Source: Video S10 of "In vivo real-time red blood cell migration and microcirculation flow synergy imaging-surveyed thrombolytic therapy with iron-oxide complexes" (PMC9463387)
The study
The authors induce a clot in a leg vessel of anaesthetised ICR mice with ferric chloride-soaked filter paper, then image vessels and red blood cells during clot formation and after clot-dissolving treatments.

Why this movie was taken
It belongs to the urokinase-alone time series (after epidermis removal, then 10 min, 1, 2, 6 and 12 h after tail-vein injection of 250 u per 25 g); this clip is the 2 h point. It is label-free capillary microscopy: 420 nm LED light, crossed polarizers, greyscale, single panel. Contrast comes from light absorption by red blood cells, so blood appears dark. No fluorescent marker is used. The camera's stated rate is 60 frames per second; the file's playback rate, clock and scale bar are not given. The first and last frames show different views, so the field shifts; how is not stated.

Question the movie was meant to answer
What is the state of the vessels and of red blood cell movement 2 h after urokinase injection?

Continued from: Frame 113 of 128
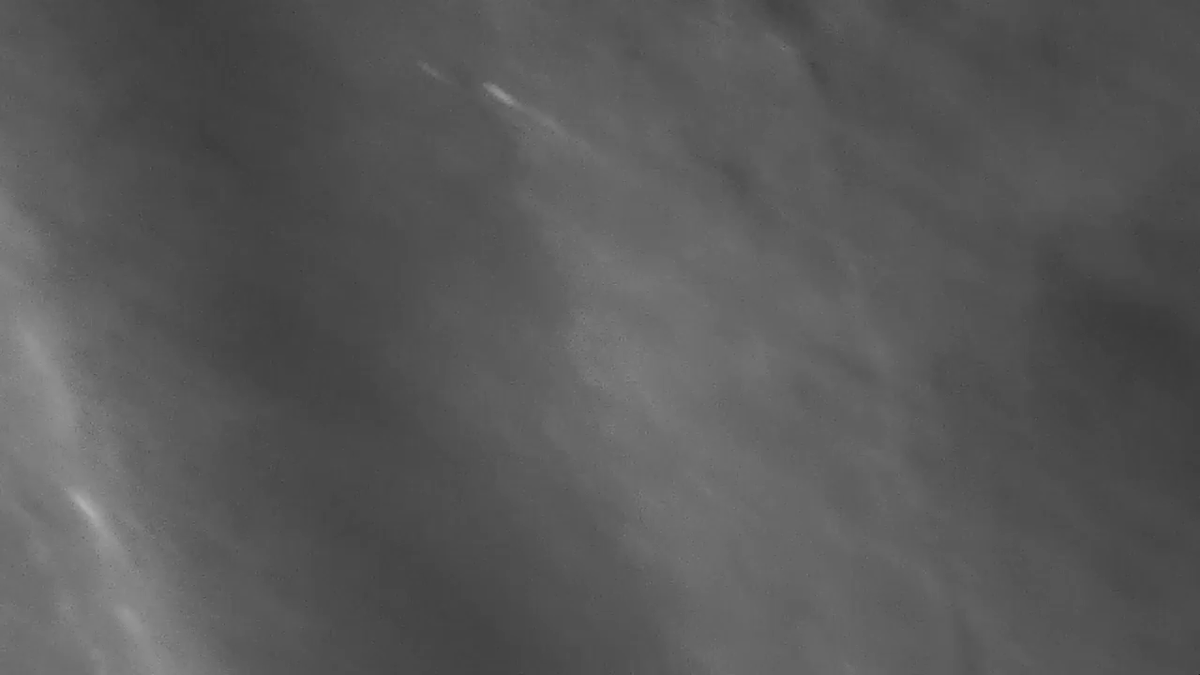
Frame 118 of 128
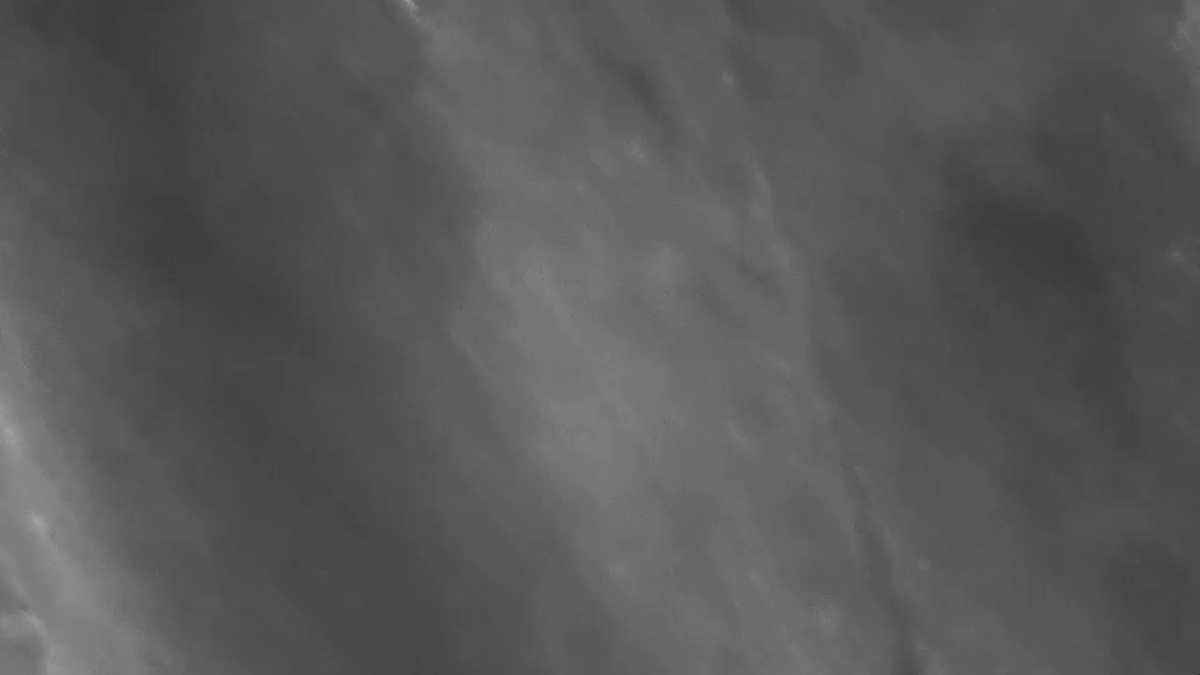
The narrow limb's likely course carries red cells farther than I could show before. Beyond its thinned, faint portion, a distinct dark lumen comes into view along the same pale strand and widens away from the faint stretch. Red cells on both sides make a terminal blockage there less likely, and favour a dip in depth, fewer red cells or a partial obstruction. A separate vessel meeting the strand is possible, and clotted cells would look equally dark, so flow after urokinase remains unproven.

The tissue shifts obliquely in small steps, then jumps farther in the last one, yet appears sharper, so it had probably slowed by then. The short capillary-like segment, strand and new lumen keep their spacing, so their clarity is not refilling.

The diffuse dark area also moves with the tissue and now shows paler tissue beyond it. It is probably a bounded deep structure, but vessel and muscle remain indistinguishable.

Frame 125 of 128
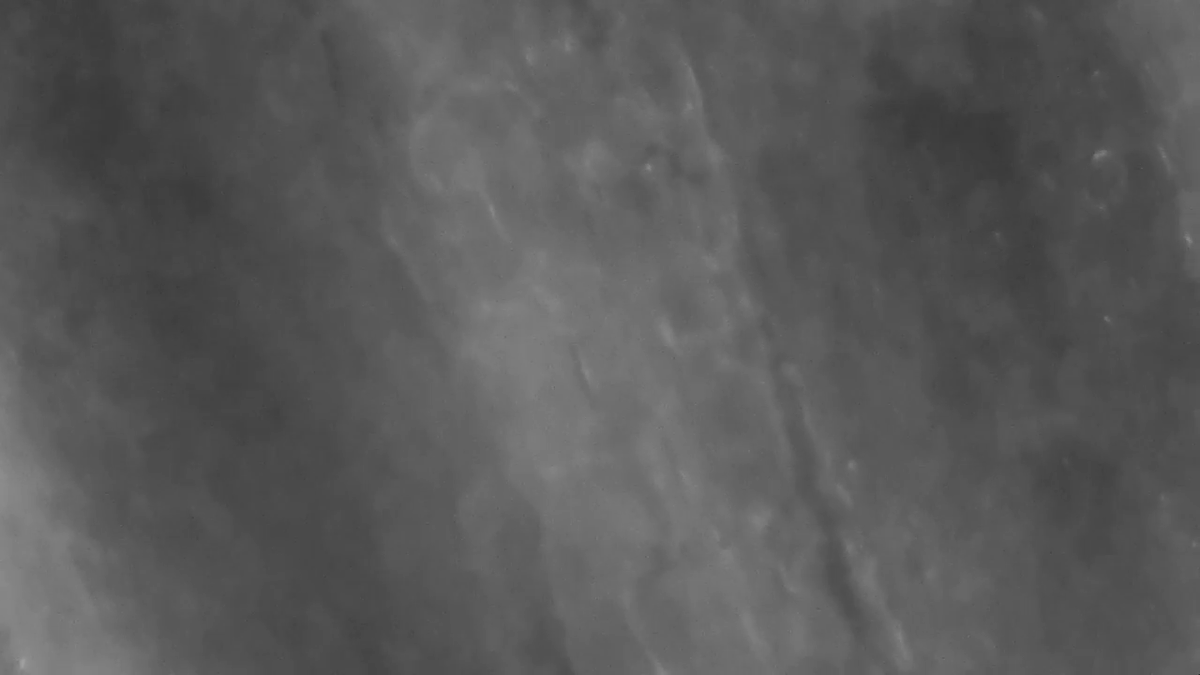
The narrow limb's lumen carries red cells along a longer stretch of the pale strand than I could show before, but flow remains unproven. The tissue slides obliquely, nearly along the limb, and slows, so smear falls and more lumen enters view. From its widest, darkest part the lumen tapers to a thin dark line beside the strand, without an abrupt end. This strengthens continuity over a separate vessel or complete blockage; shallower depth, narrowing or fewer red cells could explain the taper.

Its slightly uneven edge and darkness keep their place beside neighbouring bright spots, and no plasma gap or cell cluster travels along it. Stagnant or partly clotted cells would fit, as would fast, packed flow.

The diffuse dark area resolves into irregular patches without paired walls, making a single large vessel less likely than muscle seen through uneven pale tissue. Rounded, bright-rimmed outlines, probably fat cells, also sharpen, which is not a response to urokinase.

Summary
This leg vascular bed carries red cells in a wide, hairpin-like vessel, probably a venule, that continues into a narrower limb through tissue with probable fat cells and collagen-rich sheaths. Haemoglobin absorption marks lumens that contain red cells. In other work, urokinase generates plasmin, which cuts fibrin and can release trapped cells; no lysis was seen here.

Frames 1–12 show the wide vessel, its side branch and most of the narrow limb filled, but a pale gap interrupts the limb beside a bright patch. During frames 13–35 displacement of the leg or stage carried most of this view away; lengthwise smear partly bridged the gap, which was plain again by frame 26. From frame 65 the limb could be followed past a thin branch, with fixed darker and lighter patches (frames 82–106). By frame 125, a dark lumen tapered along a pale strand, probably the same limb farther on. Several apparent rests are one image repeated (frames 18–20, 30–33, 70–73, 84–86, 99–102, 114–116 and 126–128; frames 3–5 nearly so), so they cannot show stasis. Real-time playback at 60 frames per second would make this about 2 seconds, but playback rate is unknown.

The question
The movie answers this partly: it shows vessel filling, but not red-cell movement. Two hours after urokinase, the wide vessel and most of the narrow limb contained red cells, with one persistent pale gap (frames 1–26) and a faint, tapering portion (frames 109–125). The gap could be pale clot, trapped plasma, constriction or overlying tissue.

After correcting for displacement, the limb's pattern stayed fixed to the tissue in the genuinely renewed quiet frames (44–59 and 82–104), with no travelling gap or cluster. A slow, uneven stream should have shown; a fast, well-mixed one could escape. The uninjured leg's vessels also show no followable cells in their clip, so a fixed pattern does not prove stasis.

The companion clip at 1 h shows what appears to be the same limb, with the same fork, oblique capillary, bright patch and pale gap. The gap therefore probably neither opened nor newly formed between 1 and 2 h. The clips do not show whether it predates injury, so they cannot say that urokinase failed.

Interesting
1. The narrow limb is interrupted by a pale gap with a blunt dark end beyond it (frames 1–26). Residual red-cell-poor clot, constriction or overlying tissue could cause this. Confidence is high for the gap and for its presence at 1 h, low for cause. A focus series with labelled fibrin and platelets, and the same site before injury, would separate these.

2. The limb's darker and lighter patches keep their places beside the tissue (frames 82–106). Trapped, unevenly packed red cells would do this, but so would fixed depth or wall differences around moving blood. Confidence is high for the fixed pattern, low for stasis. Faster, short-exposure imaging of a few labelled red cells would test it.

3. Short dark capillary-like segments lie among probable fat cells (frames 1, 35 and 96), with no complete network visible. Small vessels may remain poorly perfused even where larger ones contain red cells, but depth could hide connections. Confidence is low. A fluorescent plasma dye with tracked red cells, compared with an uninjured leg, would test this.

